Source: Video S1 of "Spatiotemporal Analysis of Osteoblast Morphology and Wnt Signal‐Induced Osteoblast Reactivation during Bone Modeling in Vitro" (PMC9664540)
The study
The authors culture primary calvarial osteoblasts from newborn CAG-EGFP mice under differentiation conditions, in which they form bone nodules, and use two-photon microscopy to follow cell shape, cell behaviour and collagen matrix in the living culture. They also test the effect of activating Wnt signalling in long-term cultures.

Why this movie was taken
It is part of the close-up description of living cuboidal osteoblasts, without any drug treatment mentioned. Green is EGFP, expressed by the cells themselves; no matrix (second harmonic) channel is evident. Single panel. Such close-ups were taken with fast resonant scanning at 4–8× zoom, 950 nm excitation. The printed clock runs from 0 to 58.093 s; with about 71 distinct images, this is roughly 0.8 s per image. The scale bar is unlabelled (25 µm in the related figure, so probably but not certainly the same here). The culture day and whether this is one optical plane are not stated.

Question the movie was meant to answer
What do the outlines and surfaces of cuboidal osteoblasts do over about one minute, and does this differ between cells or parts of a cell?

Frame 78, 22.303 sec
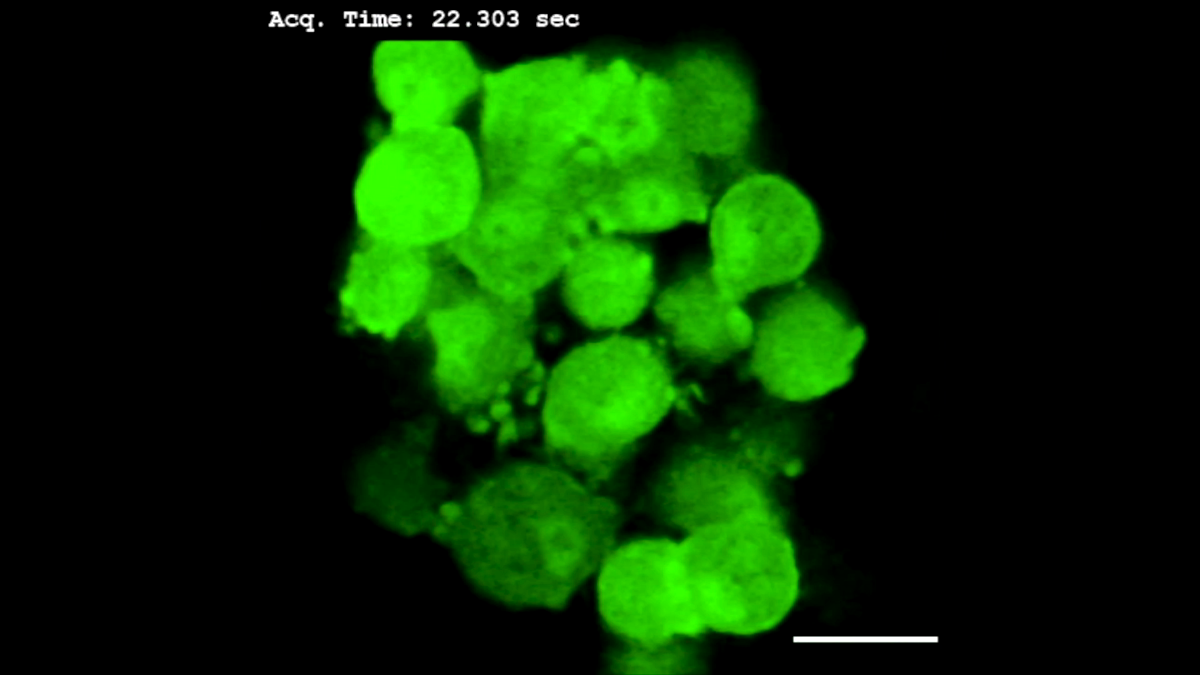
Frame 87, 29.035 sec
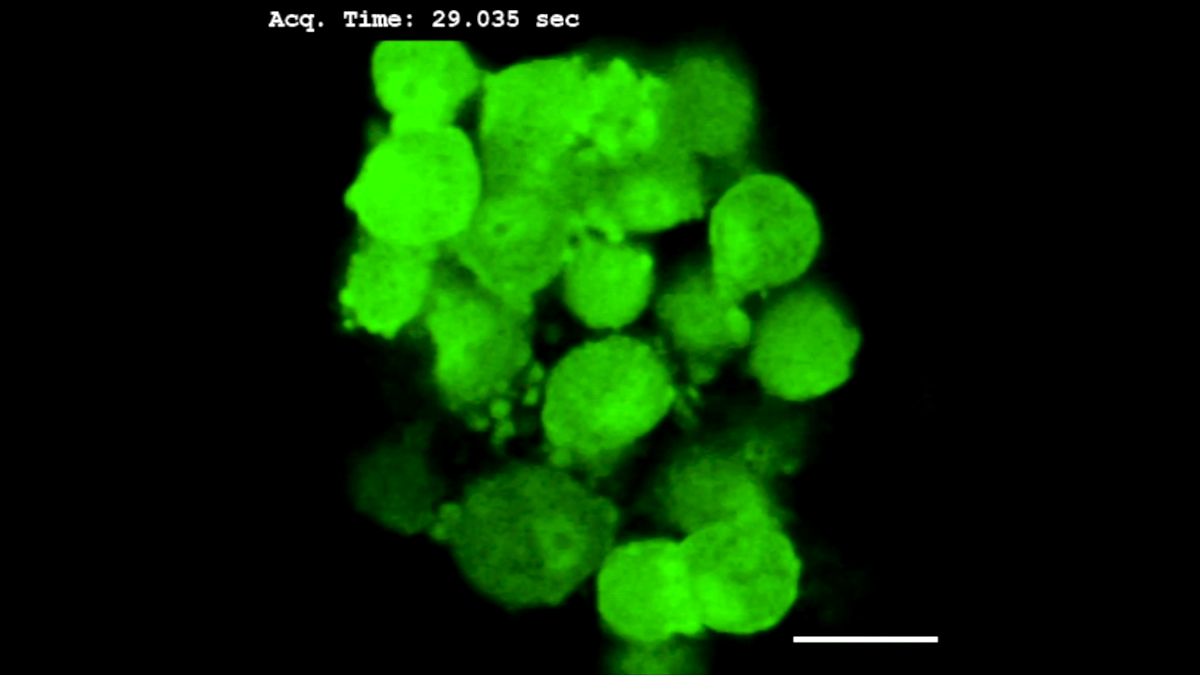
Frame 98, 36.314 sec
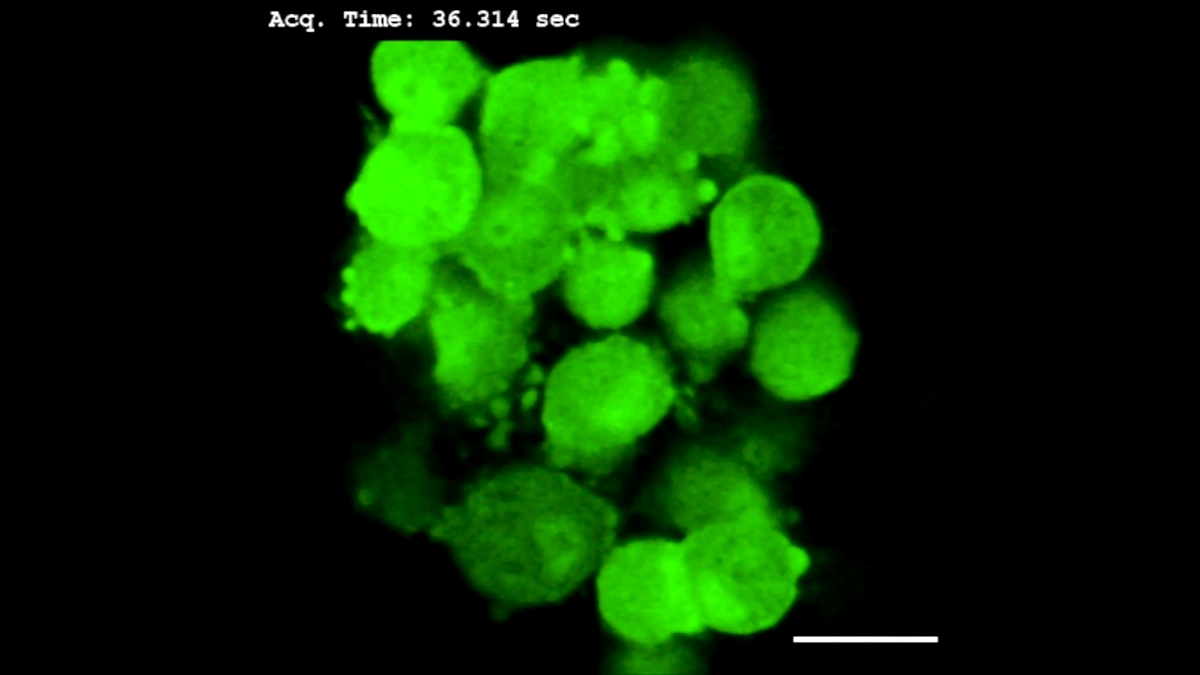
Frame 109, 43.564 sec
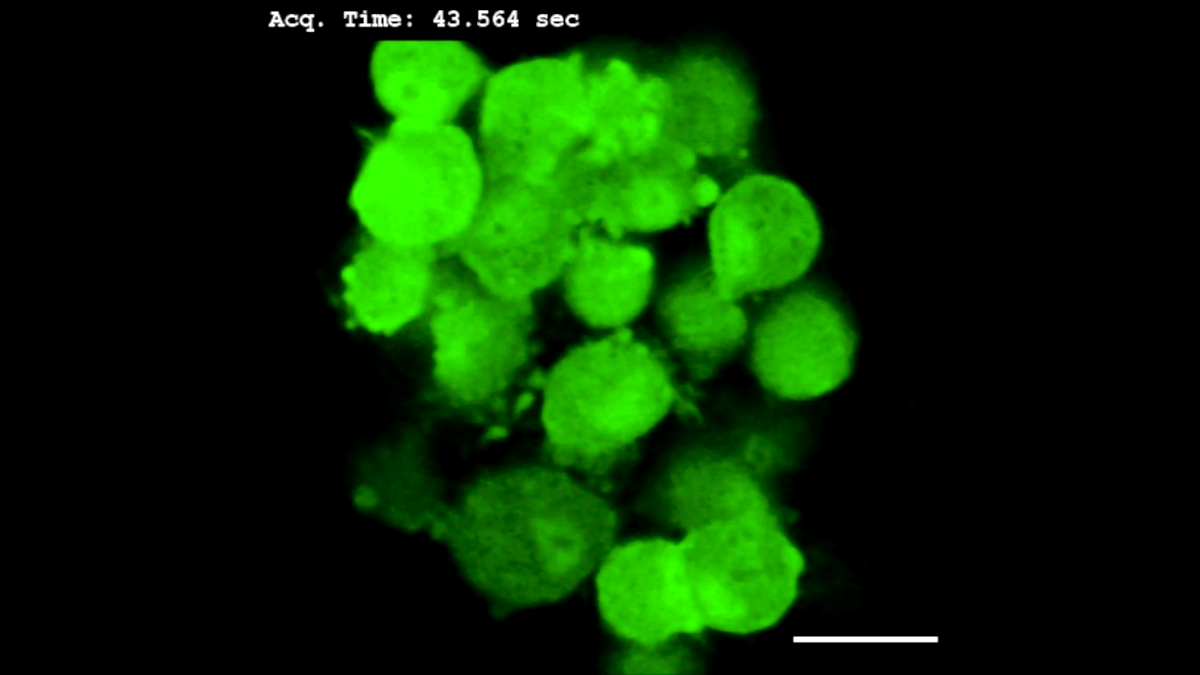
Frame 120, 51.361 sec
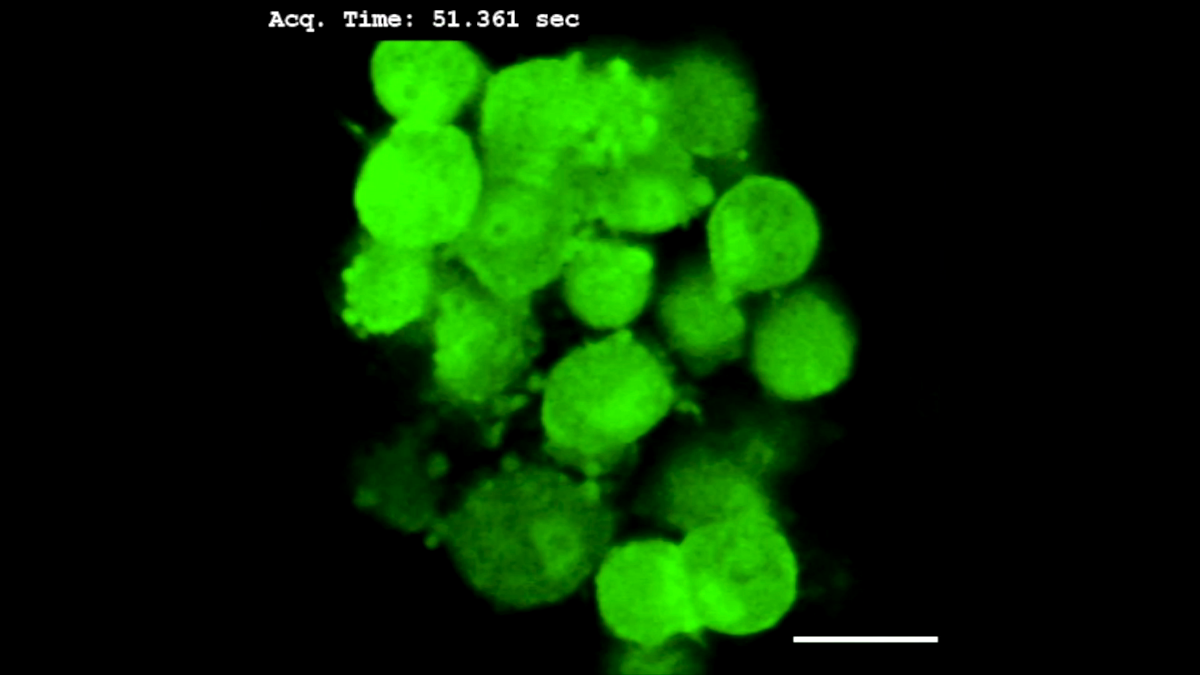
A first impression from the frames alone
A pointed spike appears where a rounded bulge has faded. Seen: a bulge fills the notch from about 17 s. A thin spike stands out from about 36 s as the bulge fades, and persists to the end with small changes in angle and length. Known: filopodia and retraction fibres are thin and can outlast blebs. Inference: the bleb may have left a tethered fibre as it collapsed, or an actin-based process may have grown at the bleb site. This would be a bleb-to-process conversion, relevant to how osteoblasts start slender extensions.

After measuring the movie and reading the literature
A thin spike swings past a fading bleb
At one site in one movie of living bone-forming cells, a thin spike stands where a rounded bulge has faded, but it is first seen beside the neighbouring cell while the bulge is still nearly full size, so it probably swung in rather than forming from the bulge.

What cannot be tested comes first. This is one event in one apparent plane of cytoplasmic EGFP; there are no neighbouring planes, no actin or membrane label and no perturbation. Ownership and cause are therefore open.

What is seen: between two upper-left osteoblasts a rounded bulge rises at about 18 s, peaks at 27 s and falls to half by 40 s. That is an ordinary bleb by the paper's own figures. A spike is also real, but its history differs from the description. It first shows clearly at 32-33 s as a streak along the upper cell's edge. In raw pixels a gap divides it from the bulge, at 34% of the dimmer object at 33 s, closing steadily until the two are joined at 37 s. Through 33-36 s the bulge is still at 77-83% of its peak rise. The streak then moves in one continuous track from 84° to -16° about the notch in 10 s. Its own axis turns only about 45°, so much of this is sliding. From 49 s it lengthens, then dims and breaks up, so it does not simply persist.

This order speaks against the bulge turning into the spike. As a comparison, 0 of 10 other bleb sites left a free thin spike, but only five are informative, and 0 of 5 would still allow conversion at up to about 45% of blebs. Other points also go against my reading: the gap is only partial, so a hidden shared root is possible; spike and bulge are joined from 37 s; and at a separate 'claw' a rounded arc becomes prongs within about 10 s, with its earlier history unseen. Faint early wisps in the gap are weak evidence.

The best reading, an inference at about 65%, is a filopodium-like process or fibre moving through the plane beside a retracting bleb. Active sweeping and passive dragging cannot be separated.

Video S2 contains many pointed processes among blebs but is sampled about every 5 s, so 0 of 3 movies opened could test the sequence. The paper's figure of this field ends at 25.9 s, before the spike; Figs 4 and 5 and Supplementary Fig. 7 do not show it. Sweeping filopodia are established in other cells (PMC8960877), and filopodia and blebs are known to share sites. What is left is one modest example in an osteoblast. That frame-difference bleb counts might include such processes is a suggestion, not measured.

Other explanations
1. Bleb-to-process conversion, meaning a tether left by the collapsing bleb or actin growth at its site (about 15%). For: same place, joined from 36-37 s, later outward growth, the claw's arc-to-prongs change. Against: the streak is present with a gap before the bleb fades and enters from the far side; 0 of 5 informative blebs left a spike.

2. Fold or rim of a sheet or second bleb tilting through the plane (about 15%). For: one apparent section, fast apparent turning, width about 1.3 µm. Against: it stays rod-like and extends freely outward at 49-54 s.

3. Passive dragging of a fibre by the retracting bleb or a shifting cell: a variant of the best reading, which these data cannot separate from active sweeping.

4. Artefact from drift, repeats, compression or clipping (under 5%). Against: drift below 1 px, repeats removed, a continuous track over about 36 images, a near-flat control box.

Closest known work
Nearest, opened by passages: PMC8960877. Filopodia rotate and sweep in many cell types; mean tip speed 0.4 deg/s for free cells, and it quotes 1.2 rad/s for macrophages. Same: a thin process sweeping. Differs: no osteoblast bleb site in the passages read. Our apparent ~10 deg/s (about 6 deg/s for the axis) lies between the quoted values but includes sliding. Left as new: only one example in a cuboidal osteoblast, beside a retracting bleb.

PMC3782453, opened by passages: in Theileria-transformed macrophages, blebs expand along existing filopodia-like protrusions. Same: shared site. Differs: filopodium first, the reverse order.

PMC9337749, opened by passages: review; sites with filopodia or microspikes show more blebbing (Dictyostelium, zebrafish germ cells). Same: association. Differs: no bleb turning into a spike.

PMC5532237, abstract only: Dictyostelium blebs favour concave regions, fitting a bleb in a notch.

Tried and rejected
A Hessian ridge tracker locked onto cell edges; only its drift and bulge columns and late tip positions are used. A first raw-gap profile locked onto the upper cell's edge from frame 95 on and is discarded for those frames; it was redone with fixed streak positions and the most favourable line. Automatic counting of all bleb sites mixes blebs with edge drift, so 10 bleb sites and the claw were inspected by eye, unblinded. Single-spike histories in S2 are too sparse in time. S5 and S6 were not opened: they are the hours-long BIO series.

